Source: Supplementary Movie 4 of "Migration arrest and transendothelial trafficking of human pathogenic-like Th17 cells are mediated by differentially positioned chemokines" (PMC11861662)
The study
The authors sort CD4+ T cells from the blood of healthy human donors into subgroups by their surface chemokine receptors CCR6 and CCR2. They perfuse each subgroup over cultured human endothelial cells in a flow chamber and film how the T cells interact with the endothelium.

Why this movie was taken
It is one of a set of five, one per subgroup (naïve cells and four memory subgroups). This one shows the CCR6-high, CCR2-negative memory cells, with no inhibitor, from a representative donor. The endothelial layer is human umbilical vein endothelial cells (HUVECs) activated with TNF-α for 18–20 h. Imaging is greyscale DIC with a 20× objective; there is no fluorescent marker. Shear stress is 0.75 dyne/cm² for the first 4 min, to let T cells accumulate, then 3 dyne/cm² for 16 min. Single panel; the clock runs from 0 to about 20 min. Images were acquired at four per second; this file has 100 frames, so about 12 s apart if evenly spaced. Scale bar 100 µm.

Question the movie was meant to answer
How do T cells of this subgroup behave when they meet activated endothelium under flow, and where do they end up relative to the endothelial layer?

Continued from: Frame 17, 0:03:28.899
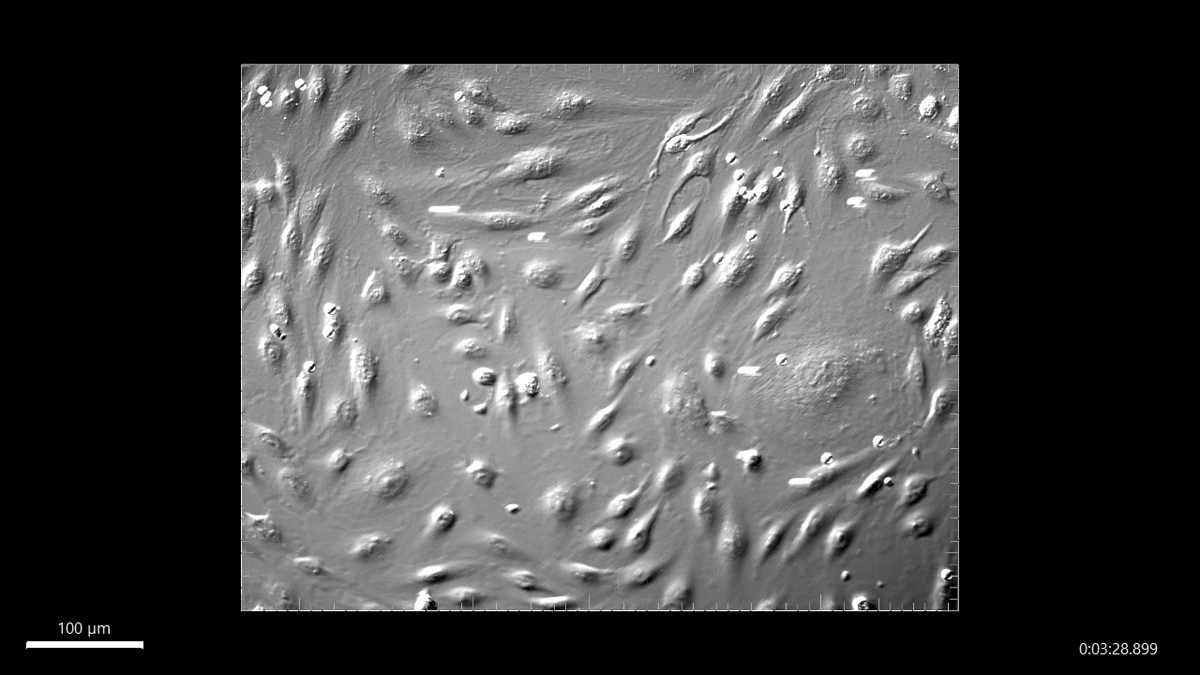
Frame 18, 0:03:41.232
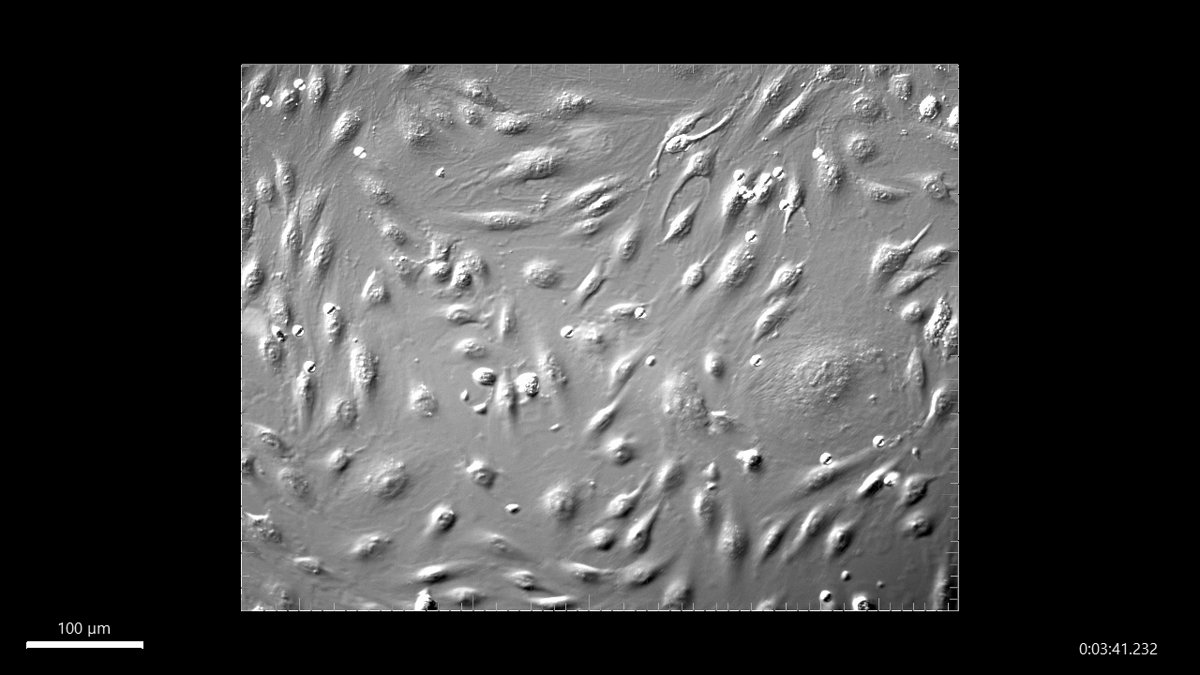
The T cell population keeps its balance of held and rolling cells, and the roller leaving the broad HUVEC shows how steady rolling can be. It advanced another 22 µm or so in 12 s, the same 1.8 µm/s as before, and now sits at that endothelial cell's downstream margin. A constant speed suggests that bonds form at its leading edge about as fast as they break behind, with no sign yet of the slowing expected if integrin activation were taking hold.

The core around the granular HUVEC, the two T cells below the broad HUVEC and several over elongated HUVECs stay within about 2 µm. One elongated HUVEC kept one of its two T cells; the other either detached or rolled about 28 µm downstream, where a contact has appeared. Two contacts near the core are also lost, while new ones form on two mid-field HUVECs that held none 12 s earlier. Most held cells remain round and on top. The lengthened T cell on the downstream side, however, has shifted about 5 µm since 3:04, mostly across the flow and not downstream, so at least one has probably passed from arrest to crawling before the shear rises.

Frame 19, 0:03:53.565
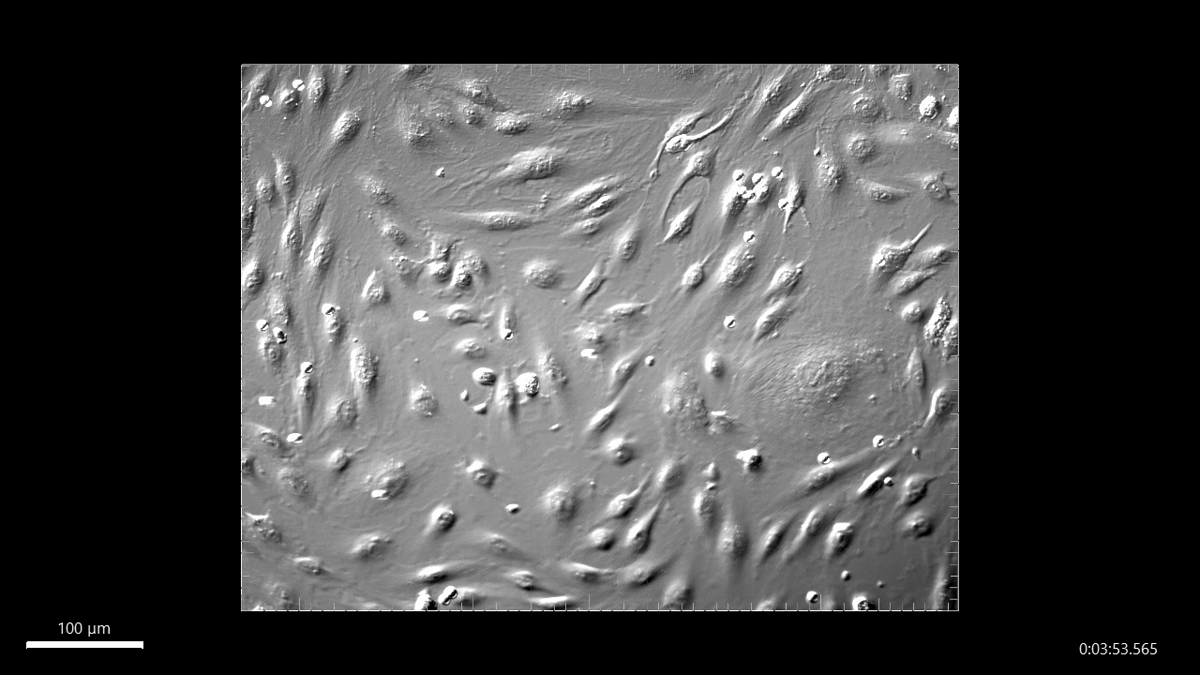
The T cell population ends the low-shear phase still split, with the firmly held fraction keeping its place while looser contacts are exchanged. Around the granular HUVEC most of the core shifts no more than about 2 µm, as do the two T cells below the broad HUVEC and two on elongated HUVECs at the downstream side. There, a third T cell probably slid about 30 µm (2.4 µm/s) past a neighbour that stayed put, so adhesion again differs between cells on nearly the same endothelium.

The steady roller has left the broad HUVEC's margin; the nearest cell lies well off its flow path, so its fate is uncertain. Several newcomers over the downstream half look stretched along the flow by motion during exposure. They are probably skimming or briefly tethered, and should not count as captured.

Most held cells remain round, and none is clearly transmigrating. The polarised T cell between two elongated HUVECs is the exception: it has moved about 9 µm since 2:40, across and slightly against the flow (roughly 7 µm/min), which fits integrin-based crawling. How the held cells resist higher shear is still untested.

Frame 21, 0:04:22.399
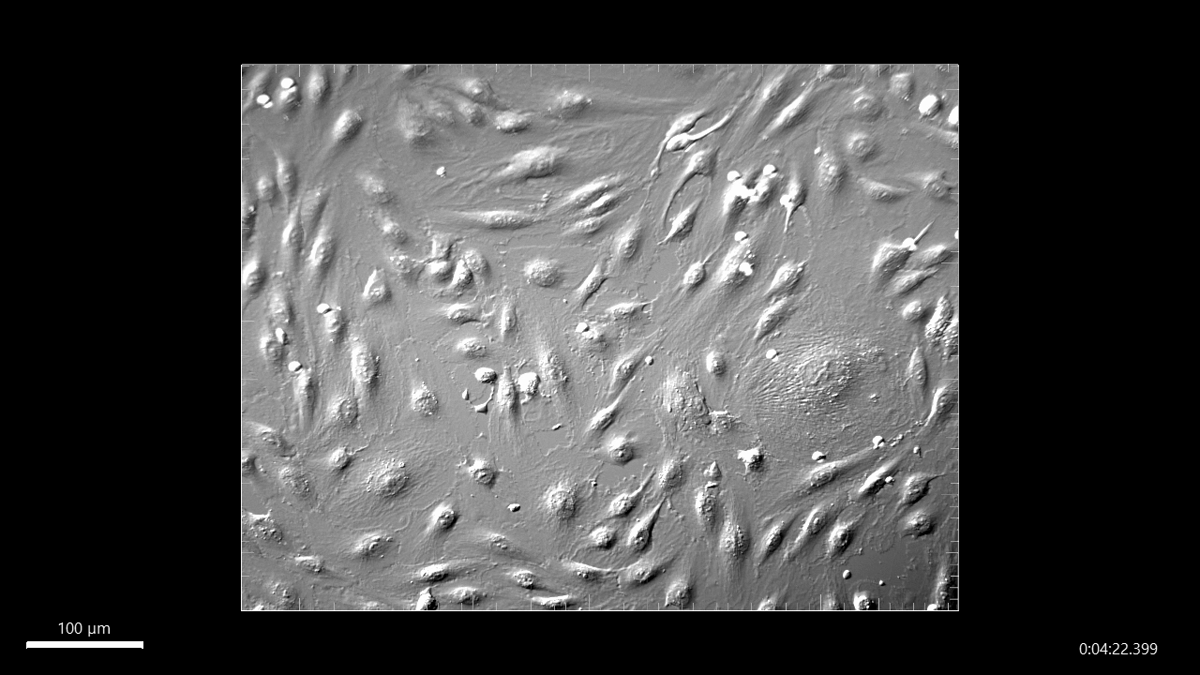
The T cells have now met the rise to 3 dyne/cm², due at about 4:00, and the higher drag separates them by how well they are bound. By 4:08 roughly ten contacts have gone, including several on the downstream elongated HUVECs and one downstream of the broad HUVEC. Cells with only weak or few bonds have probably been stripped away.

The arrested fraction largely survives. The core stays on the granular HUVEC, and one of the two T cells below the broad HUVEC barely moves. Many survivors, however, now creep about 3–11 µm downstream in 29 s, where most previously shifted 2 µm or less. This shared direction favours bonds yielding and re-forming under load. The already polarised T cell between two elongated HUVECs behaves differently: it stays lengthened and moves about 4 µm mostly across the flow, so crawling persists under the higher drag.

Rolling also persists: one T cell advanced about 20 µm in 14 s (1.4 µm/s), and new contacts appear on the broad HUVEC and beside the core. Most T cells remain compact and bright; the focus change blurs detail within the core, so spreading there cannot be judged, and no transmigration is evident.

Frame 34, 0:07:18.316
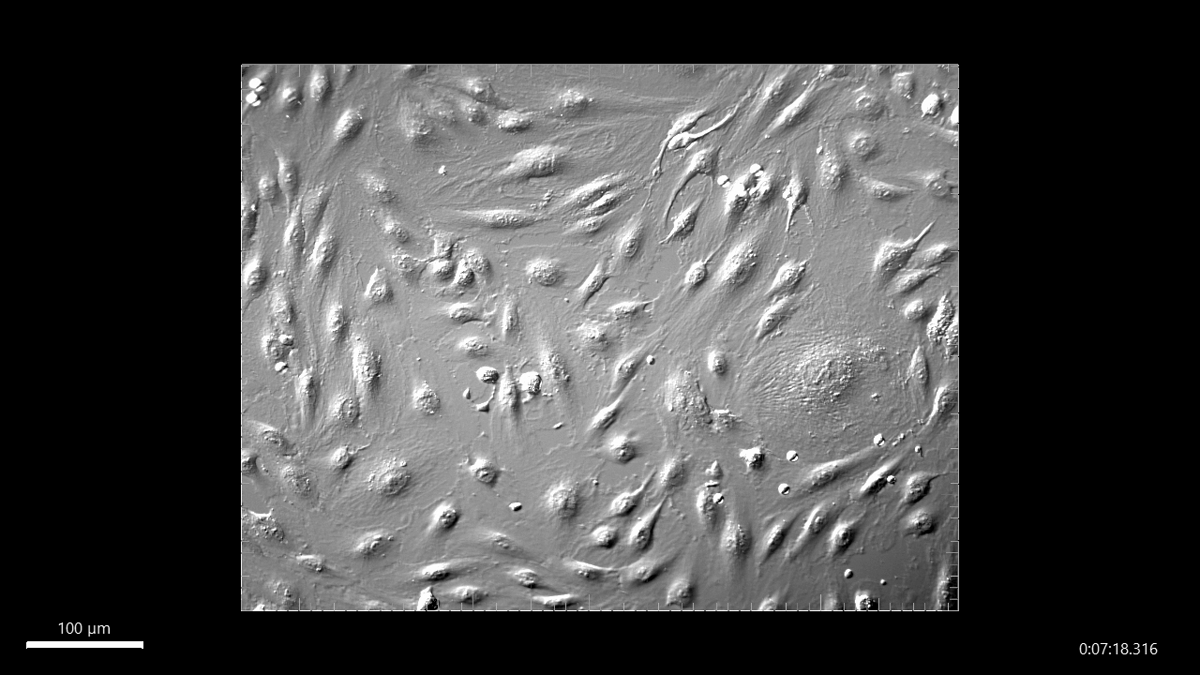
At 3 dyne/cm² the endothelium is losing T cells, and many survivors cling by bonds that yield slowly. T cells on the granular HUVEC next to the core are gone by about 5:20, as is the one sliding on the broad HUVEC. New contacts are too few to replace these losses, through harder capture or perhaps reduced supply.

Below the broad HUVEC, one T cell stays within about 2 µm for three minutes. Its companion holds until about 5:48, then creeps roughly 22 µm downstream, mostly at 0.2–0.3 µm/s, so what I read as consolidating arrest was not permanent. A newcomer covers about 35 µm in 40 s, then slows to a few micrometres per 25 s, suggesting arrest can still begin under load. Their round bodies and straight downstream paths favour slow rolling or sliding over crawling.

The core remains bound but has rearranged. Most survivors stay round and refractile above the endothelium, but two are changing shape without being swept downstream. The polarised T cell between two elongated HUVECs broadens and becomes irregular, and the T cell held on the tailed, spindle-shaped HUVEC begins to lose its round outline from about 7:05. Both changes fit spreading after firm arrest; neither yet shows crossing.

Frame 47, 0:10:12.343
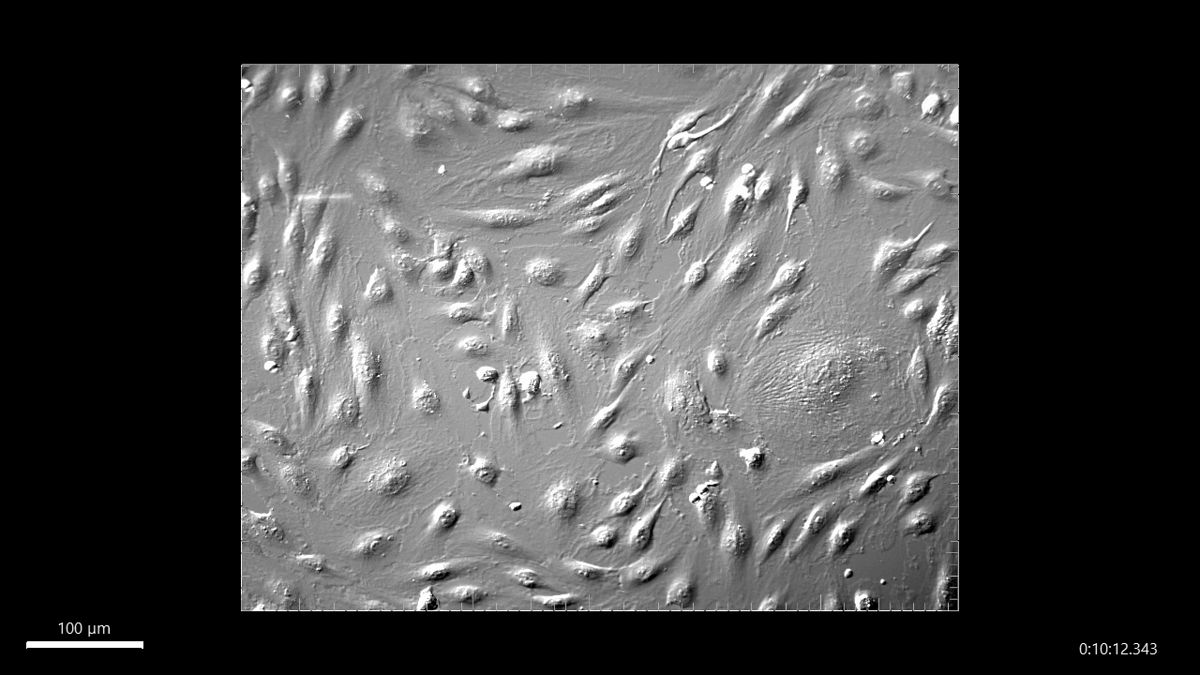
The high shear keeps thinning the T cell population, but several survivors now flatten against the endothelium instead of rolling off. The T cell on the tailed, spindle-shaped HUVEC merges with that cell's outline between about 7:18 and 8:50 without sliding away, and the HUVEC stays brighter and bulkier than before capture. It has probably spread along the HUVEC, on or beneath it. In the core, some bright cells give way to low-contrast bodies in the gap between the granular HUVEC and its neighbour, so part of the apparent loss may be cells entering a junction. The T cell by the broad HUVEC's lower margin stays within about 2 µm but loses its crisp round outline, and the one between two elongated HUVECs becomes flat and angular.

Other attachments still yield. Below the broad HUVEC, one T cell is gone by 7:43. Another slides about 9 µm in 25 s, then 36 µm in the next 26 s, and by 8:50 has joined a T cell already held against a compact body. At the core's downstream edge, one T cell creeps about 14 µm, then nearly stops beside a thin HUVEC process. A streak of about 45 µm shows free cells still passing.

Flattening makes crossing plausible, but none is established yet.

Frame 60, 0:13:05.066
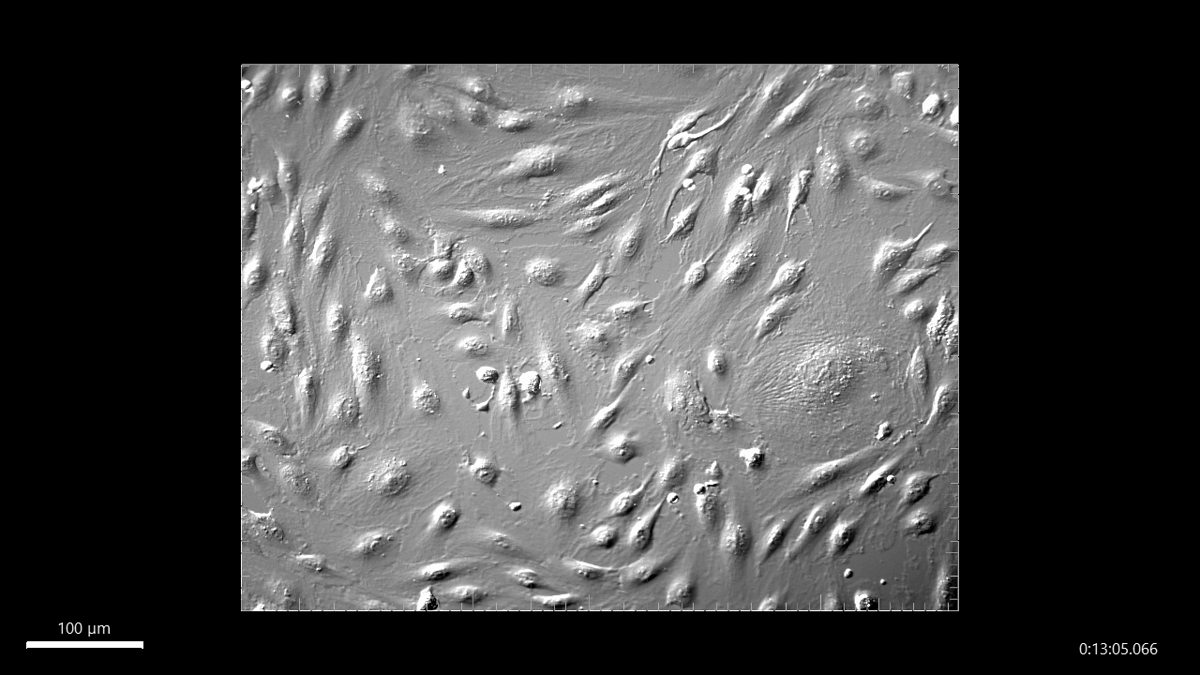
Some of the remaining T cells have probably begun to cross the endothelium. The one between two elongated HUVECs turns from bright to low-contrast between about 9:30 and 11:50, and by 13:05 its outline lies within the neighbouring HUVEC's body. In the core, a flat, grey body emerges from about 10:50 in the gap between the granular HUVEC and its neighbour. In other work, T cells under an endothelial layer flatten and lose the dark edges that DIC gives those on top (PMC5810271), so both are probable transmigration through junctions, though no label confirms it. A low, flattened T cell also appears at the upstream end of the tailed HUVEC, most likely the one that had merged with it.

The T cell by the broad HUVEC's lower margin loses more than half its brightness above background and moves about 7 µm obliquely, partly against the flow, which drag cannot do. It keeps one dark edge, so it may be only partly under. Another, at the field's downstream edge, crawls about 14 µm, mainly across the flow.

Elsewhere attachments yield: the T cell by the thin HUVEC process slides about 16 µm farther, and one slips gradually about 25 µm out of the compact-body cluster, still round.

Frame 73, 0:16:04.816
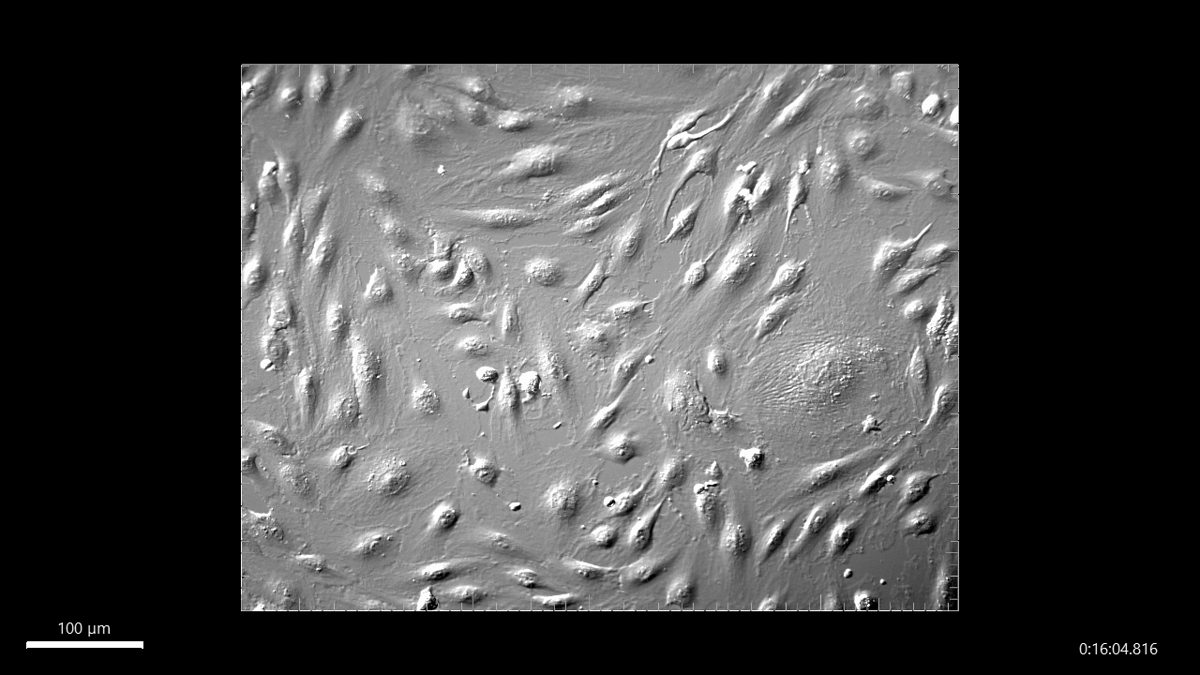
Late crawling is now the main event among the firmly held T cells, above and probably below the endothelium. The one by the broad HUVEC's lower margin stretches by about 14:38 and is star-shaped with short projections by 15:36, moving roughly 12 µm in three minutes (about 4 µm/min), obliquely downstream. In the core, a T cell that had stayed round and bright for minutes spreads from about 14:50 and stretches along the granular HUVEC's margin, while the flat, grey body shifts about 6 µm until it overlaps that HUVEC, consistent with crawling beneath it. The flattened T cell at the tailed HUVEC's upstream end pulls clear of it. At the downstream edge another moves about 13 µm against the flow and 15 µm across it; other work links such upstream crawling to LFA-1 on ICAM-1 (PMC6527389).

Other T cells still roll. The one by the thin HUVEC process slides about 32 µm and then 69 µm in successive 25 s steps and is gone by about 14:10, so its bonds failed progressively. The round one released from the compact-body cluster rolls about 35 µm by 13:55, then slows beside a granular HUVEC.

The star-shaped cell still stands in some relief, so its crossing is probable at most.

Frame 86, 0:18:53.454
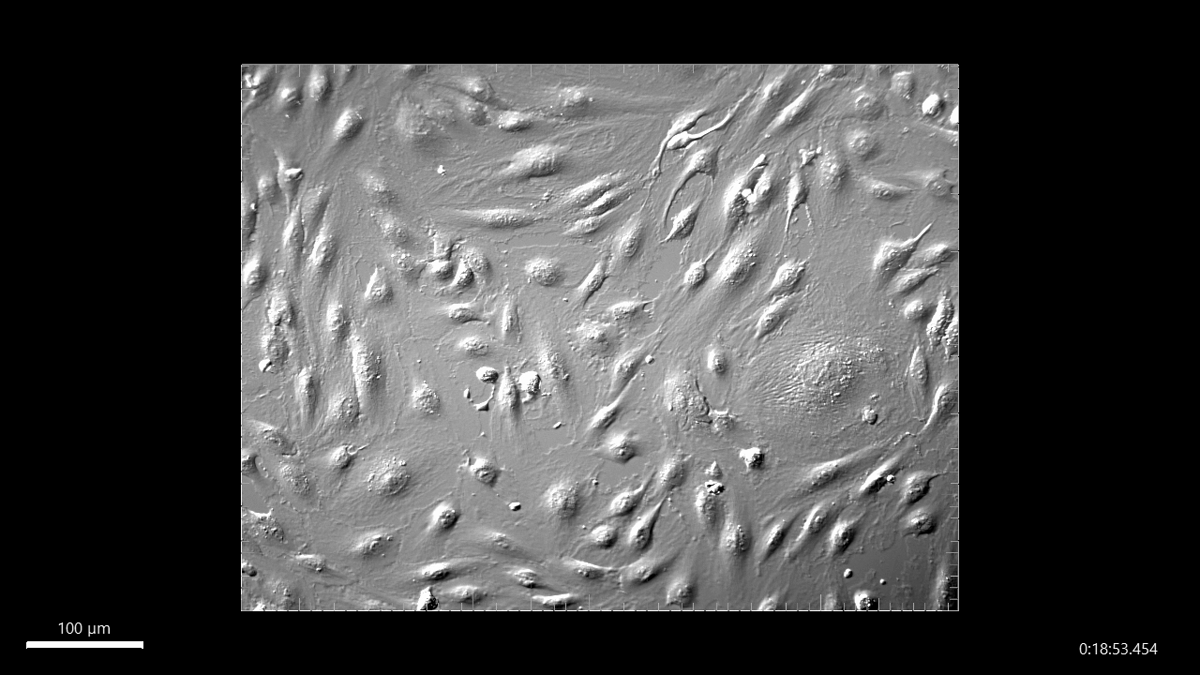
The T cells that resist the flow now crawl by their own traction, one of them directly upstream. The T cell that entered at the downstream edge travels about 22 µm against the flow in under three minutes (roughly 8 µm/min), crossing from one elongated HUVEC onto its neighbour while changing shape. Drag cannot drive this; in other work CD4+ T cells on HUVECs crawl upstream through LFA-1 and ICAM-1 (PMC6527389). It is still bright, so probably on top. The T cell by the broad HUVEC's lower margin moves about 8 µm almost directly across the flow, drawing in its projections; its low brightness suggests it lies at least partly beneath the endothelium.

In the core, the spread T cell becomes long and thin along the granular HUVEC, and the flat, grey body remains within that HUVEC's outline, as expected for a transmigrated cell. The T cell held by the compact body also flattens by about 17:35.

Looser adhesion still fails: the one beside the granular HUVEC downstream creeps about 6 µm in the first 40 s, then slides roughly 20–27 µm per 26 s and is gone by about 18:14. The core has fewer bright cells partly because some have flattened or probably crossed, and not only because they detached.

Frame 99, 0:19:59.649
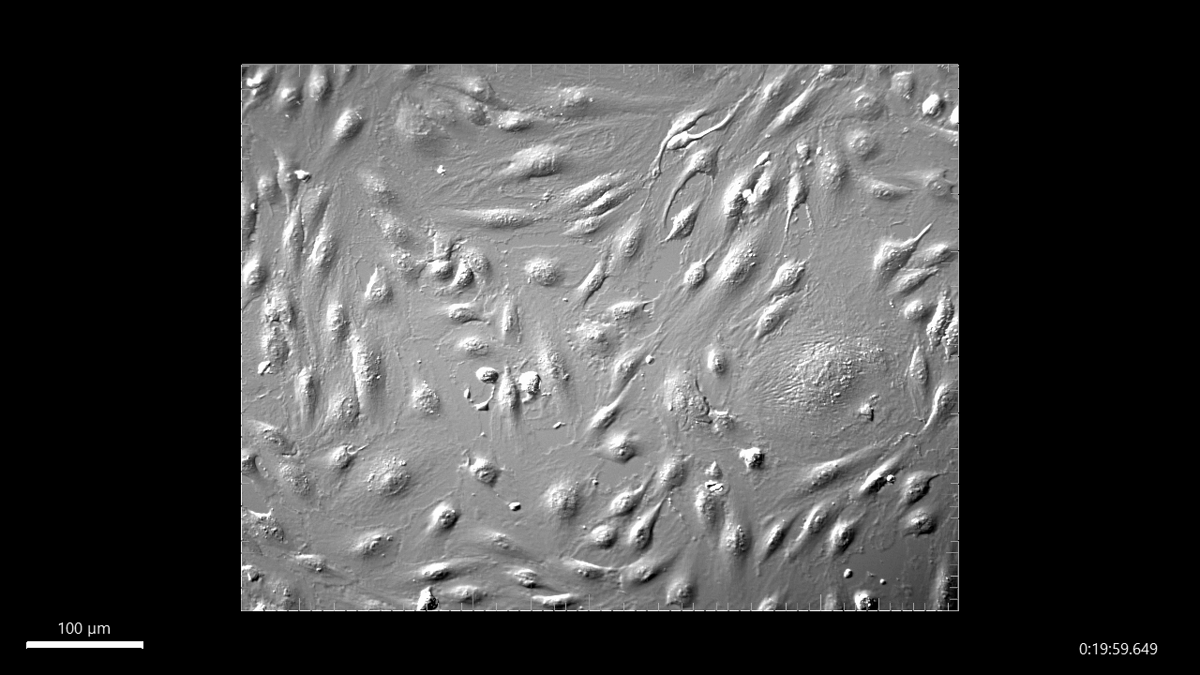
The remaining T cells now mostly hold, reshape and crawl rather than roll, so the high shear has left a small, well-anchored fraction of about a dozen. The T cell by the broad HUVEC's lower margin pushes out short, uneven projections again and moves another 5 µm or so in 66 s, mostly across the flow and toward the HUVEC's centre. Its repeated extension and rounding fit crawling by actin protrusion and integrin traction.

On the downstream elongated HUVECs, the upstream-crawling T cell advances about 6 µm farther against the flow, still bright and apparently on top. Its upstream path has been continuous, so stretching alone does not explain it. Another T cell at that edge becomes more angular, and the one by the compact body lies flat.

The population therefore ends on both sides of the question. Bright cells remain above the layer, while low-contrast, flattened ones overlap the granular HUVEC and an elongated HUVEC downstream, and another lies flat beyond the tailed HUVEC's upstream end. The first two have probably crossed, as the matching loss of refractility and overlap suggest; the third and the cell by the broad HUVEC's margin are less certain. Without a label, none can be placed beneath the HUVECs with certainty.

